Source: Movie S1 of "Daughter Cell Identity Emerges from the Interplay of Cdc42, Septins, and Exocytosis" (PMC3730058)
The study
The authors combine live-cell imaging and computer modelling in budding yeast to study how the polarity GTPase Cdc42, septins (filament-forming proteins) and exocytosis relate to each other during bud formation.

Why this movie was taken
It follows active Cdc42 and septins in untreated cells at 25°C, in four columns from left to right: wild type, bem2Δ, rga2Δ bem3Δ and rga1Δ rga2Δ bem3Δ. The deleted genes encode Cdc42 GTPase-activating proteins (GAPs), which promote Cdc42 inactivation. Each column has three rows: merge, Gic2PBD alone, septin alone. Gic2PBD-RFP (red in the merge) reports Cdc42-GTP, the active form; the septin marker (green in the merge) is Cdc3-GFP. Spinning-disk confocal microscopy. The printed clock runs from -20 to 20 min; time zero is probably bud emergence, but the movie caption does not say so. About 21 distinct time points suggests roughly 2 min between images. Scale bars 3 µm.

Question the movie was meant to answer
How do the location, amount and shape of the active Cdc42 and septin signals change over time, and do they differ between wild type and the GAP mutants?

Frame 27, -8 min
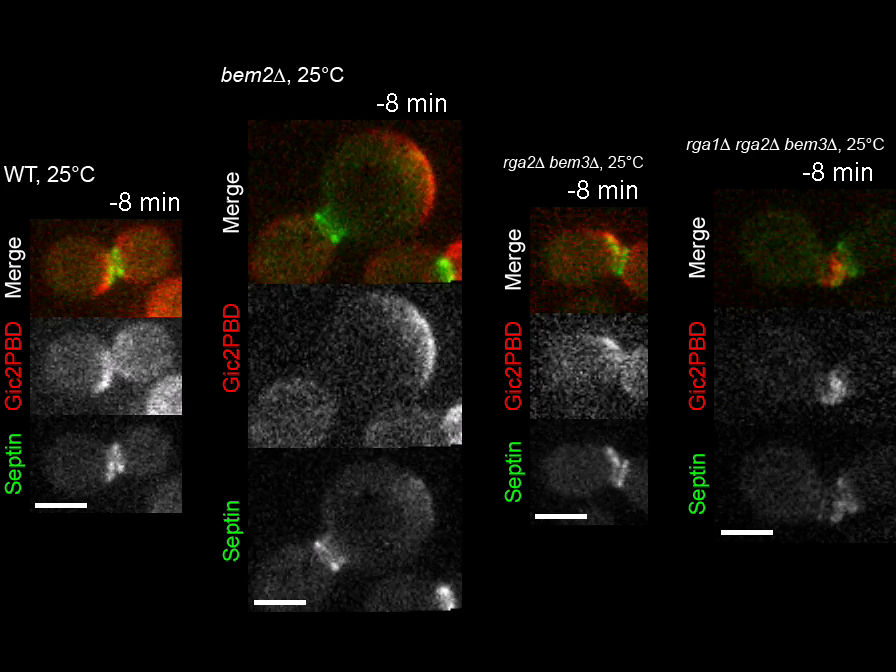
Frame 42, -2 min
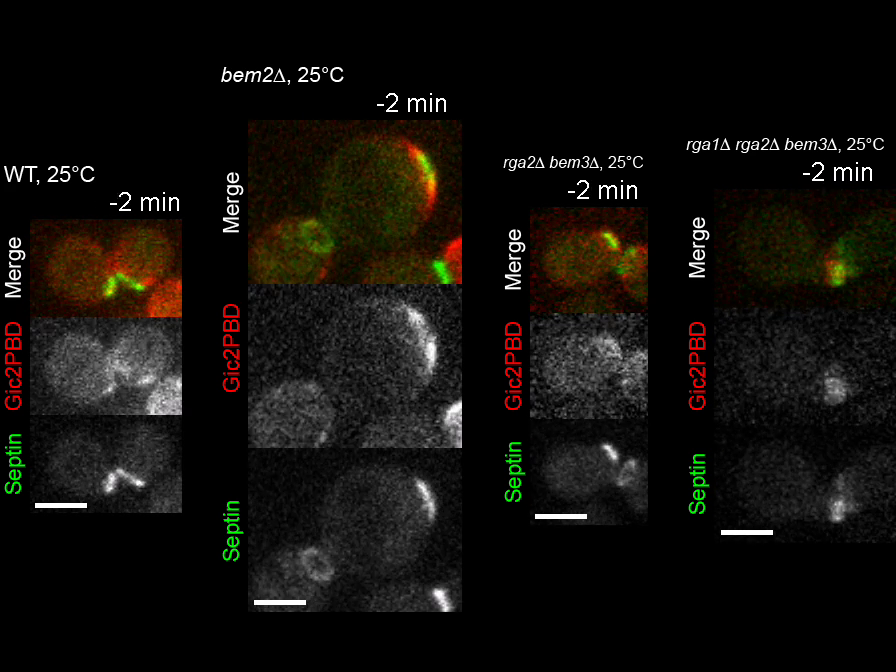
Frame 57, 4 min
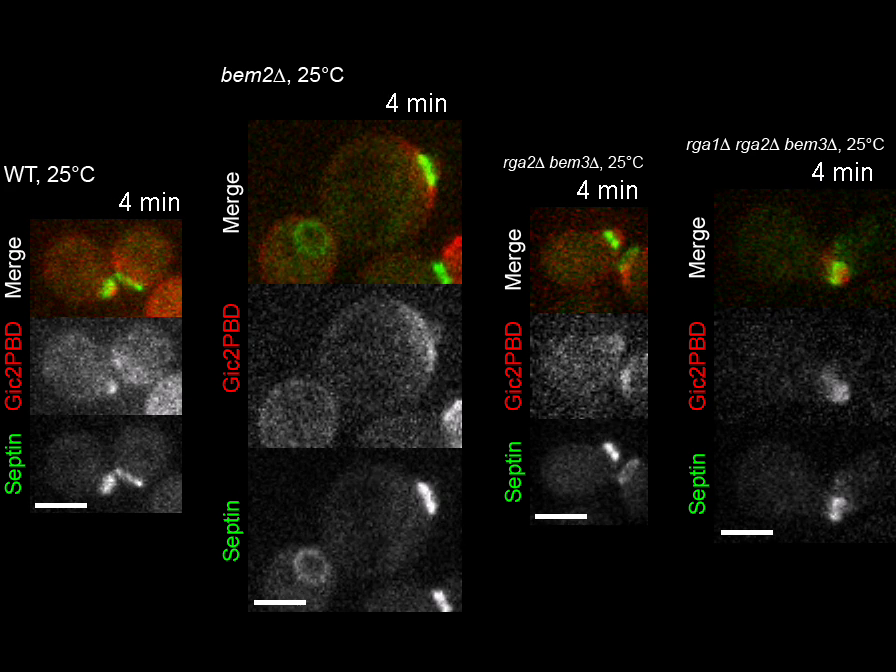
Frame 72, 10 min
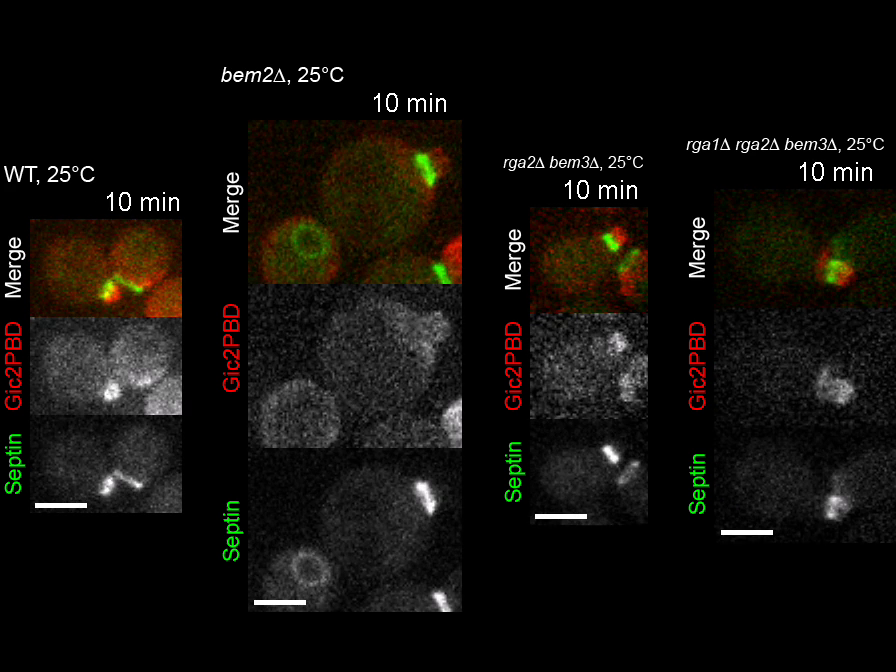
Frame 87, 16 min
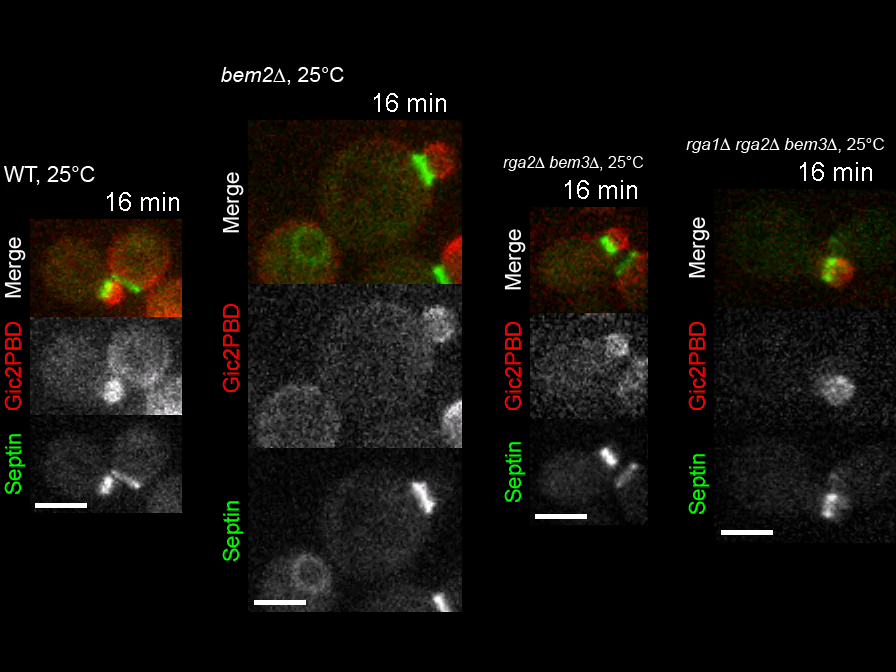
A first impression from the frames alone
In bem2Δ, septins seem to condense in one part of the broad Cdc42 crescent, and the bud forms there rather than where active Cdc42 lasts longest. Seen: from about -8 min Cdc3-GFP is biased to one side of the crescent (the end away from the bright neighbour). By 0-4 min the dense septin bar sits on that side, and the strongest remaining Gic2PBD lies beside it, mainly on the other flank. That flank keeps Gic2PBD until about 8-14 min, yet the bud emerges at the septin bar and the leftover Cdc42 domain fades without making a bud. Established: Cdc42-GTP recruits septins, and septins are thought to bring in inhibitors. Inference: when the Cdc42 domain is too wide, the place where septins condense may decide which part becomes the bud, with Cdc42 then drawn into the bud from outside the bar. The bud site would then be refined by septins or exocytosis, not by the Cdc42 peak alone. A tilted bud site or a single optical plane could fake the offset.

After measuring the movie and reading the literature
Leftover active Cdc42 fades beside the bud
In the one yeast cell filmed without the Cdc42 inhibitor Bem2, septins gather in a narrow bar inside a much wider band of active Cdc42, the bud grows at that bar, and most of the active Cdc42 left beside it fades within about twelve minutes without making a second bud.

The decisive test, whether early septins or Cdc42 better predict where the bud forms, needs many bem2Δ cells, z-stacks and a septin mutant. It could not be run: there is one bem2Δ cell and no other movie. What follows is 1 of 1 cell.

In that cell active Cdc42 covers about 70° of cortex (4 µm) at -8 min. Septins gather in a bar of about 32° and the bud grows at that bar. Red remains beside it, stronger on the lower flank at 4-8 min, and is mostly gone by 12 min with a small excess again at 14 min; no second bud appears. This part of the first reader's description stands. A comparable flank was not measured in the WT or rga2Δ bem3Δ cell, so it is seen in 1 of 3 cells scored, too few to assign it to the genotype.

The claim that septins pick one side is unresolved. The pre-bud Cdc42 centroid lies on average 2.5° (0.15 µm) below the later bar, with a spread of 8.9° across settings. Evidence for a real offset is that the sign is negative at 13 of 14 time points and the lower side was already redder before septins arrived. The earliest septin signal is high but very faint. Evidence against is the small size and the opposite sign at -4 min. A control that rotated the septin image by known angles recovered them; it makes an offset near 20° unlikely but cannot exclude 0.5 µm. The strongest red is on the lower flank at -2 and 0 min but not from 2 min on, when the bar sector, which includes the bud, is equal or brighter. A dip of Cdc42 at the bar, expected from septin feedback, is clear only at -2 min. Depth averaging, drift and clipping limit precision.

The source paper shows this cell in Figures 3D and S4C, plots the late shallow Cdc42 minimum for 14 bem2Δ cells, and proposes that septins, GAPs and exocytosis narrow the Cdc42 profile. It does not measure a lateral offset. The nearest later paper opened, PMC12623784, reports larger Cdc42 clusters with nearly unchanged rings on halving BEM2.

Seen: bar, bud at bar, fading flank. Untested: why the flank fades and whether septins set bud position. The seen part is already in the source paper's figures; the offset is a weak lead.

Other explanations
1. Septins choose an off-centre part of the crescent and so set the bud position. For: consistent sign, lower-biased red before septins, high early septin signal. Against: mean pre-bud offset only -2.5° with 8.9° spread, and a positive value at -4 min. No perturbation, so even a real offset would not show septins are the cause. 0.1.

2. Geometry: tilted bar, rotation or drift after cell separation, unequal depth averaging. For: the Figure S4 legend gives average projections of 11 slices; the old partner turns at -4 to 2 min; the fitted centre drifts by several px. Against: red and septins are in the same image, and same-time offsets at 6-8 min remain near -7°. As main cause of the small offset, 0.17.

3. Haze from the bright neighbour. Against: red is near zero below about -30° from -6 min. 0.03.

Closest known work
Nearest: PMC3730058 (source, opened). Same cell pictured, same slow Cdc42 loss plotted as a mean over 14 cells, same feedback scheme. Left as new: only the flank-by-flank time course and a possible offset of about 0.5 µm or less, which is unproven.

PMC12623784 (opened in passages): BEM2 hemizygous and Cdc24-38A cells have larger Cdc42-GTP clusters with nearly unchanged septin rings. Same: ring size need not follow an enlarged cluster. Differs: size, not position within the cluster, in the passages read.

Not opened (title and abstract opening only): PMC7289848, PMC10617600, PMC4728132, PMC3840788. None of the openings shown reports an offset.

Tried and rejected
My first report said the WT cell also has a Cdc42 flank beyond the bar that fades. Measurement does not support that: WT red on the side away from the old neck is 36-55 from -12 to 4 min with no fall, so I withdraw it. In rga2Δ bem3Δ that side is 48-65 before 2 min and 35-40 by 8-12 min, a small drop with no clear flank. The near-neck sides of both cells are mixed with neighbour and old-ring signal and were not used. WT and rga2Δ bem3Δ lines were fixed in place, so cell movement is uncorrected.

I had also called the offset simply not confirmed, and the flank level by 10-12 min; both are narrowed above. The septin-feedback dip rests on one time point and is no longer offered as main evidence. First script failed; first jitter run gave undefined values and was redone. The first alignment of the WT panel was spoilt by label text and redone. Red peak position was dropped: spread 14-20° before 2 min.

